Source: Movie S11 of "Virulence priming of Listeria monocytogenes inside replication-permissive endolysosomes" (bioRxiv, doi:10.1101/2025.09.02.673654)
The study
The authors infect human epithelial cell lines with Listeria and film the bacteria in vacuoles called eSLAPs, which carry the marker LC3. They ask which bacterial and host factors control these vacuoles. Listeria normally secretes the pore-forming toxin listeriolysin O (LLO, gene hly).

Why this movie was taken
It tests a strain whose hly gene was replaced by the gene for alpha-hemolysin (HLA) of Staphylococcus aureus, a distantly related toxin that makes smaller pores; companion movies show other strains. Host cells are live LoVo (human colon adenocarcinoma) cells stably expressing mRFP-LC3 (cyan). Bacteria express GFP (orange; MOI 50 in the matching figure). Actin is magenta. Single merged panel; spinning disk microscopy, maximum projection of z-planes 0.7 µm apart. The printed clock gives time after infection, from 03h02m to 07h30m, over 39 frames (about 7 min apart on average). Scale bar 10 µm.

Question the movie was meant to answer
What happens over time to bacteria that make HLA instead of LLO, in number and position, and how does the LC3 signal relate to them?

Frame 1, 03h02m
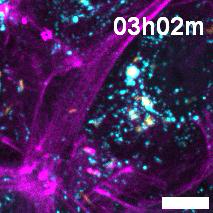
Human LoVo epithelial cells have taken up Listeria and are marking some of the compartments that hold them with LC3. Listeria enters inside a plasma-membrane vacuole. Normally LLO perforates that membrane, so the bacterium can reach the cytosol, divide and recruit host actin through ActA. LC3 can be attached to damaged or stressed vacuole membranes, or to autophagosomes. In eSLAPs, the bacteria stay enclosed by LC3-positive membrane. Here HLA replaces LLO, which tests whether smaller pores can support escape, a lasting LC3-positive vacuole, or neither.

At 3 h the bacteria are in mixed states. In the central cell, several GFP-positive bodies overlap strong mRFP-LC3 in a cluster, probably near the nucleus, and the brightest is a rounded body about 2–3 µm across. This suggests bacteria in LC3-decorated vacuoles, although a projection cannot prove enclosure. Many smaller LC3 puncta without GFP are probably host autophagosomes or other LC3-bearing vesicles. Other bacteria, including a single rod beside the cell's actin-rich border, show little LC3. Below the cluster, two short rod-shaped structures are rich in actin, at least one with some GFP signal. They could be escaped bacteria recruiting actin, or bacteria at entry sites or beneath cortical actin; one frame cannot decide. Growth and movement also remain to be seen.

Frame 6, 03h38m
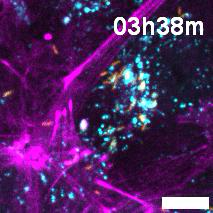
At least one LC3-decorated compartment appears to have opened and let its bacteria out. The brightest GFP- and LC3-positive body stays compact and rounded until 03h24m, moving about 3 µm along with the neighbouring LC3 cluster. By 03h31m its GFP signal is an irregular clump, and by 03h38m several separate rods lie beside the cluster, toward the cell's actin-rich border, with much less LC3 on them, while LC3-rich material stays behind. The body therefore probably held several bacteria, and the abrupt change favours membrane rupture over slow growth. HLA might contribute, but need not: Listeria lacking LLO altogether leaves its entry vacuoles almost as fast as wild type in LoVo cells, where phospholipases and host factors can replace the toxin (PMC7580998). Rods arriving from another focal depth cannot be excluded.

The freed rods show no clear actin coats or tails yet. Elsewhere in the cluster, GFP still overlaps LC3, so not all bacteria have escaped. Near the border, an actin-rich body with LC3 at its edge at 03h31m is probably the one strongly positive for both by 03h38m, perhaps a bacterium being newly targeted.

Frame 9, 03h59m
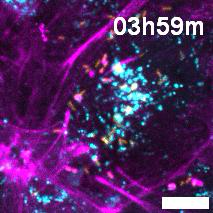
The freed bacteria are now recruiting host actin, which supports the earlier reading that they reached the cytosol. At 03h45m the rods beside the LC3 cluster still lie close together and nearly bare. By 03h52m they have spread toward the cell border and some carry actin, and by 03h59m several have dense actin patches or coats, still with little LC3. ActA on the bacterial surface probably drives this through Arp2/3, since actin can assemble there only once the vacuole membrane no longer shields it. With release seen by 03h31m and actin first clear at 03h52m, the lag is roughly 15–30 minutes at this frame interval, and may reflect ActA accumulating and becoming polarised.

Two streaks suggest actin-driven movement. At 03h52m a GFP signal drawn out over about 4 µm, longer than one rod, runs into a curved actin strand along the border; at 03h59m a straight actin streak beside the brightest LC3 body ends in a GFP-positive tip. Each lasts one frame, so both are only probable comet tails.

Other bacteria remain within the LC3-rich cluster, so two populations coexist. The border body positive for actin and LC3 loses most of its actin by 03h45m and cannot be followed securely afterward, so its targeting remains unproven.

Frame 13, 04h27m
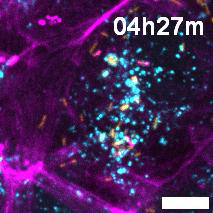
Two fates now run side by side in this cell: some bacteria stay in an LC3-positive vacuole while others remain outside LC3. The brightest compartment, beside the site of the earlier release, persists throughout and from 04h13m resolves into a GFP-positive core about 2 µm across inside an LC3 rim 2.5–3 µm across. This strengthens the case for an enclosed, eSLAP-like vacuole, although neither clear growth nor an intact membrane is shown yet.

Next to it, a rounded body wrapped in actin at 04h06m gains LC3 by 04h13m and is LC3-positive with almost no actin by 04h20m. An actin-rich body near the border similarly gains LC3 by 04h06m, then loses actin and moves inward. Exchange of actin for LC3 in about 15 minutes could be a maturing uptake vacuole or a bacterium being targeted.

The actin-coated rods behave differently: they persist until 04h20m with little LC3, but by 04h27m fewer are evident and several rods are bare. They may have dispersed or lost their actin; the tail seen at 03h59m is gone by 04h06m, so sustained propulsion is unproven. GFP rods also collect among LC3 puncta lower in the cell, where some overlap may only be projection. Net multiplication remains unclear.

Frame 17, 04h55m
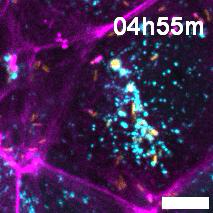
The cell still keeps its two bacterial populations apart, and the enclosed one stays confined. The compartment beside the earlier release site holds together throughout; by 04h55m it is a smooth, round, GFP-bright body about 2–2.5 µm across, with LC3 now only a thin edge and the GFP core slightly brighter. Its diameter barely changes, but half an hour is too short to exclude growth: bacteria doubling every 60–100 minutes would widen a sphere by only about 0.2 µm. The bacteria inside may therefore be dividing, arrested or dying.

Bacteria outside LC3 rarely stay actin-coated. The coated rod on the inner side of this compartment is gone by 04h41m, and an actin-rich body in the lower cluster, beside LC3 from 04h34m, is not evident by 04h48m; one persists near the border. Most peripheral rods are bare and change position between frames, so actin propulsion remains unproven and total numbers show no clear rise.

LC3 vesicles rearrange into a denser strand, probably by microtubule transport. GFP rods lie alongside it, some overlapping LC3, but new capture is not demonstrated.

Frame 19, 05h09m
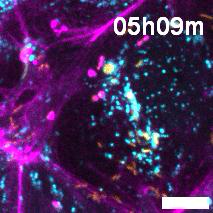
Bacteria outside LC3 are probably recruiting actin again, while the enclosed group stays confined. The actin-rich rod beside the long-lived compartment persists from 04h55m; by 05h02m it has a second actin-rich piece at one end, and by 05h09m a compact body lies apart from it. Deeper in the cell, an irregular GFP- and actin-positive patch at 05h02m is probably the pair of rounded bodies seen there at 05h09m. Separation after division would fit both cases, but so would neighbouring bacteria moving apart. Several bodies show little GFP, so some may be actin-coated host vesicles. None has a clear comet tail.

The compartment remains round and GFP-bright, with LC3 along part of its edge. Its GFP core is about 2.2 µm across at 05h09m against about 2.1 µm at 04h55m, a gain at the limit of resolution that may mark slow growth. LC3 vesicles gather into a clump, then a longer strand. In the lower cluster, GFP overlaps LC3 strongly by 05h09m, possibly reflecting capture or only overlap in projection. Rods near the lower border remain largely bare.

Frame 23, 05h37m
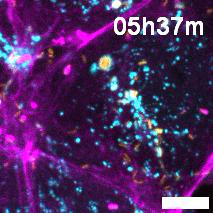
The enclosed bacteria now appear to be multiplying, while actin-rich bodies nearby convert to LC3-positive ones. The old compartment stays round with a patchy LC3 rim, and its GFP core widens from about 2.2 µm at 05h16m to about 2.5 µm at 05h37m without dimming. A vacuole filling with dividing bacteria would do this and fit an eSLAP, though swelling could add to it.

The conversions take roughly 7–15 minutes. Of the pair deeper in the cell, one gains strong mRFP-LC3 by 05h16m and is nearly actin-free by 05h23m; its neighbour seems to follow between 05h23m and 05h30m. The compact body near the compartment acquires LC3 at 05h16m and is probably the LC3 body beside it afterward. This sequence resembles the earlier ones and makes division of free, actin-coated bacteria less likely for the pair. Since GFP is weak, these may be actin-coated uptake or host vesicles, or bacteria being recaptured. Membrane damage could recruit LC3, but whether HLA causes it is untested here.

In the lower cluster, GFP resolves into separate rods, several poor in LC3, which weakens wholesale capture. Bare rods persist without a clear rise in number.

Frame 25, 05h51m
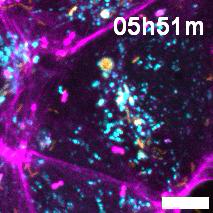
The host cell is building dense actin around new rod-shaped bodies while the old compartment stays confined and keeps growing slowly. A rod about 2.5 µm long becomes evident below the LC3 cluster at 05h44m, beside GFP rods and LC3 puncta, and by 05h51m it is still strongly actin-positive with almost no LC3. Another actin body travels about 5–6 µm from the old compartment's side toward the cell interior without an evident tail, carrying or meeting an LC3 punctum at one end by 05h51m. In the neighbouring cell below, a two-lobed actin body could be a dividing coated bacterium. The rod shapes favour ActA-coated cosytolic bacteria, but weak GFP leaves uptake vacuoles possible, and conversion to LC3 is evidently not always quick.

The compartment is GFP-bright with only patchy LC3, and its core reaches about 2.7 µm by 05h51m, a small step that continues the earlier widening. LC3 vesicles regroup into an upper clump, where some GFP overlaps, and a lower one with little GFP. LC3-poor rods persist, with no clear net multiplication.

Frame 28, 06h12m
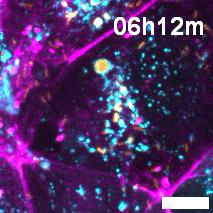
The host cell keeps turning actin-rich bodies over quickly, while the long-lived compartment still holds its growing contents. The rod below the LC3 cluster stays strongly actin-positive at 05h58m but is no longer evident by 06h05m, so its coat lasted only about 15–25 minutes. In the neighbouring cell, an actin body near the shared border gives way at 06h05m to a large LC3 body in almost the same place, probably another conversion, though replacement by a passing vesicle is possible. The two-lobed body there persists to 06h05m without separating, which weakens the division reading. The LC3 punctum no longer accompanies the body that moved inward, so that contact was probably incidental.

The old compartment remains round with patchy LC3, and its GFP core widens from about 2.7 to 2.9 µm over these 20 minutes, consistent with continuing division inside a closed vacuole. LC3 vesicles form a branched strand containing several GFP-positive bodies, while small GFP-free puncta spread across the far side of the cell, perhaps new autophagosomes. Above, the adjoining cell also keeps a compact GFP- and LC3-positive body. Sparse LC3-poor rods persist without clear net multiplication.

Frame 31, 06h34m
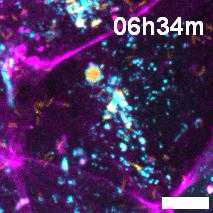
At least two bacteria outside the stable compartment may now be using actin for movement. At 06h20m a curved actin streak about 9 µm long crosses the open cytoplasm, with a thin GFP-positive, LC3-poor tip at its far end and a GFP- and LC3-positive body near the end closer to the LC3 cluster. The LC3-poor tip is the likelier motor, as ActA must be exposed to the cytosol; the other body may only lie in line. By 06h27m this streak is gone, but a straight one about 4–5 µm long appears on the opposite side of the cell, reaching from a group of GFP rods. Both resemble comet tails, yet each lasts one frame, so propulsion is unproven.

At the lower border, a rounded actin body enlarges by 06h20m. By 06h27m a smaller one lies inward with LC3 at its edge, and by 06h34m little actin remains there. If it is the same object, this repeats the earlier conversions and favours a maturing uptake vacuole.

The old compartment drifts slightly and stays round with thin LC3, while its GFP core widens from about 2.9 to 3.2 µm. Bare rods gather on the opposite side of the cell, through movement or local division; overall multiplication remains unproven. Several GFP-positive bodies stay within the LC3 strand.

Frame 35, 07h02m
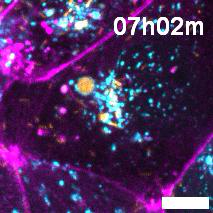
The long-lived compartment goes on enlarging at much the same pace as before. It moves about 3 µm and stays round while its GFP-bright core widens from about 3.2 to 3.5 µm by 07h02m, a volume gain of about a quarter to a third if it is spherical; LC3 remains only a thin, patchy edge, with LC3 vesicles beside it. Bacterial multiplication inside an intact vacuole would explain such steady widening and fit an eSLAP, but swelling or vesicle fusion could also contribute, as individual bacteria are not resolved. Listeria lacking any such toxin lasts in LoVo vacuoles but does not grow there (PMC7580998), so HLA may be standing in for LLO here. LC3 thinning has therefore not meant release.

Outside it, two rounded actin bodies become conspicuous nearby by 06h55m and persist, one with some LC3 overlap by 07h02m, perhaps early conversion. At 06h41m a thin streak trails an actin-rich body across the cytoplasm, another possible comet tail, but it is gone by 06h48m. The adjoining cell accumulates actin bodies near the shared border, whose bacterial content is uncertain. The LC3 strand contracts into a compact clump still containing GFP-positive bodies. Bare rods fluctuate, peaking around 06h48m–06h55m, without a lasting increase.

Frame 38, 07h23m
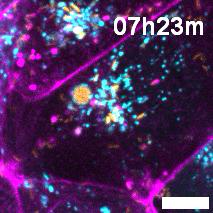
The long-lived compartment keeps widening without a pause. It stays round while drifting slightly, and its GFP-bright core goes from about 3.5 µm at 07h02m to 3.8 µm at 07h23m, grainy and edged by thin, patchy LC3. Packed, dividing bacteria in an intact vacuole would look like this, although individual rods are not resolved. Steady enlargement makes a passing swelling less likely, but does not prove multiplication.

Of the two actin bodies beside it, the upper becomes two-lobed and mixed with LC3 by 07h09m, then is no longer evident by 07h16m, consistent with another rapid conversion. The lower probably drifts inward, still actin-rich but with some LC3 overlap, so conversion is slower there. In the adjoining cell, the dense actin patch gives way to separate round bodies, probably uptake vesicles or coated bacteria.

The LC3 clump loosens into a strand and then a scattered cluster, with several GFP rods still overlapping it, probably through vesicle transport. LC3-poor rods shift position without a lasting increase.

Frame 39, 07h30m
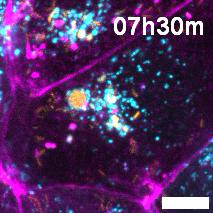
The long-lived compartment ends the movie intact, still GFP-bright and at its widest, about 3.9 µm across, so its enlargement shows no sign of stopping. LC3 is more evident along its edge, as patches on opposite sides. LC3 vesicles might be docking or fusing, or new LC3 might be attaching to its membrane, but vesicles lying against it would look the same in projection. The actin body touching it also overlaps LC3 more.

The inward-moving actin body is probably the one now paler with stronger LC3, continuing its slow conversion. Nearby, a new elongated, two-lobed actin body about 2–2.5 µm long has little LC3, so it could be a coated or dividing bacterium.

Several bacteria still overlap the LC3 cluster, while sparse, mostly dim rods lie outside it. Over 4.5 hours, HLA-producing bacteria thus show some probable release and one lasting, steadily growing LC3-edged vacuole, without clear cytosolic expansion. Because Listeria without LLO persists but does not grow in LoVo vacuoles (PMC7580998), the growth suggests that HLA can support this niche, though one vacuole cannot establish it.

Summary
Human LoVo cells hold Listeria in membrane compartments, mark some with LC3, and build actin around bacteria or vacuoles. HLA replaces LLO here, so escape must rely on smaller pores, bacterial phospholipases or both. At 03h02m several GFP-positive bodies overlapped LC3. Between 03h24m and 03h38m one compact body probably opened; separate, LC3-poor rods appeared beside it and several gained actin by 03h59m, consistent with cytosolic exposure. These coats were short-lived. Streaks at 03h59m, 06h20m and 06h27m resembled comet tails, but each lasted one frame, so motility was never established.

A neighbouring compartment kept its GFP-positive contents together from about 04h13m to 07h30m and grew throughout. Its GFP core measured about 2.0 µm at 04h27m, 2.5 at 05h37m, 3.2 at 06h34m and 3.9 at 07h30m, too gradual to stand out between neighbouring frames. Its LC3 rim thinned to a patchy edge, then became more evident at 07h30m. Meanwhile, several actin-rich bodies lost actin and gained LC3, and LC3 vesicles repeatedly clustered and dispersed.

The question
The movie answers largely, for one cell. HLA-producing bacteria follow two courses. Some lie outside LC3 as sparse rods that spread toward the cell margins: they increase from very few at 03h02m to a plateau by about 04h, after the probable release, and show no clear lasting increase later, whereas LC3-poor bacteria in the companion LLO movie multiply several-fold over the same hours. Others stay in LC3-associated compartments beside the LC3 cluster, and one of these enlarges steadily (04h27m, 05h37m, 06h34m, 07h30m), as expected for an eSLAP with multiplying bacteria, though individual bacteria are unresolved. LC3 forms a rim, then patches, around it, while overlap in the central cluster may be projection. Listeria lacking LLO persists in LoVo vacuoles but does not grow there (PMC7580998), so this growth suggests that HLA can replace LLO in supporting the niche. The compartment also outlasts those shown in the companion LLO and perfringolysin O movies, which open by about 04h41m and 05h22m; single chosen cells cannot show whether smaller pores prolong residence.

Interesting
1. The compartment's GFP core widens from about 2 to 4 µm between 04h27m and 07h30m. If spherical and equally packed, its volume rises about sevenfold, a doubling every 50–65 minutes; if it spreads only sideways, the fourfold gain in area means 70–95 minutes, nearer the roughly 100 minutes reported for LLO-producing bacteria in LoVo eSLAPs (PMC7580998). Swelling or fusion could contribute; confidence is high for enlargement, moderate for multiplication, low for rate. Three-dimensional counts, a division-dilution reporter and a luminal dye would separate these.

2. Actin-rich bodies lose actin as LC3 appears, often within 7–15 minutes (04h06m–04h20m, 05h16m–05h30m). They may be maturing uptake vacuoles or recaptured bacteria. Confidence is moderate for the sequence, low for identity. Faster single-plane imaging with a plasma-membrane marker, galectin-3 and an ActA-deficient strain would test this.

3. Bacteria outside LC3 look dimmer than the enclosed mass, dim further by roughly a third during the movie, and rarely keep actin. They may differ in GFP expression, health or ActA, but packing, bleaching, movement and projection could explain brightness; confidence is low. Single-bacterium GFP measurement, viability reporters and ActA staining would help.

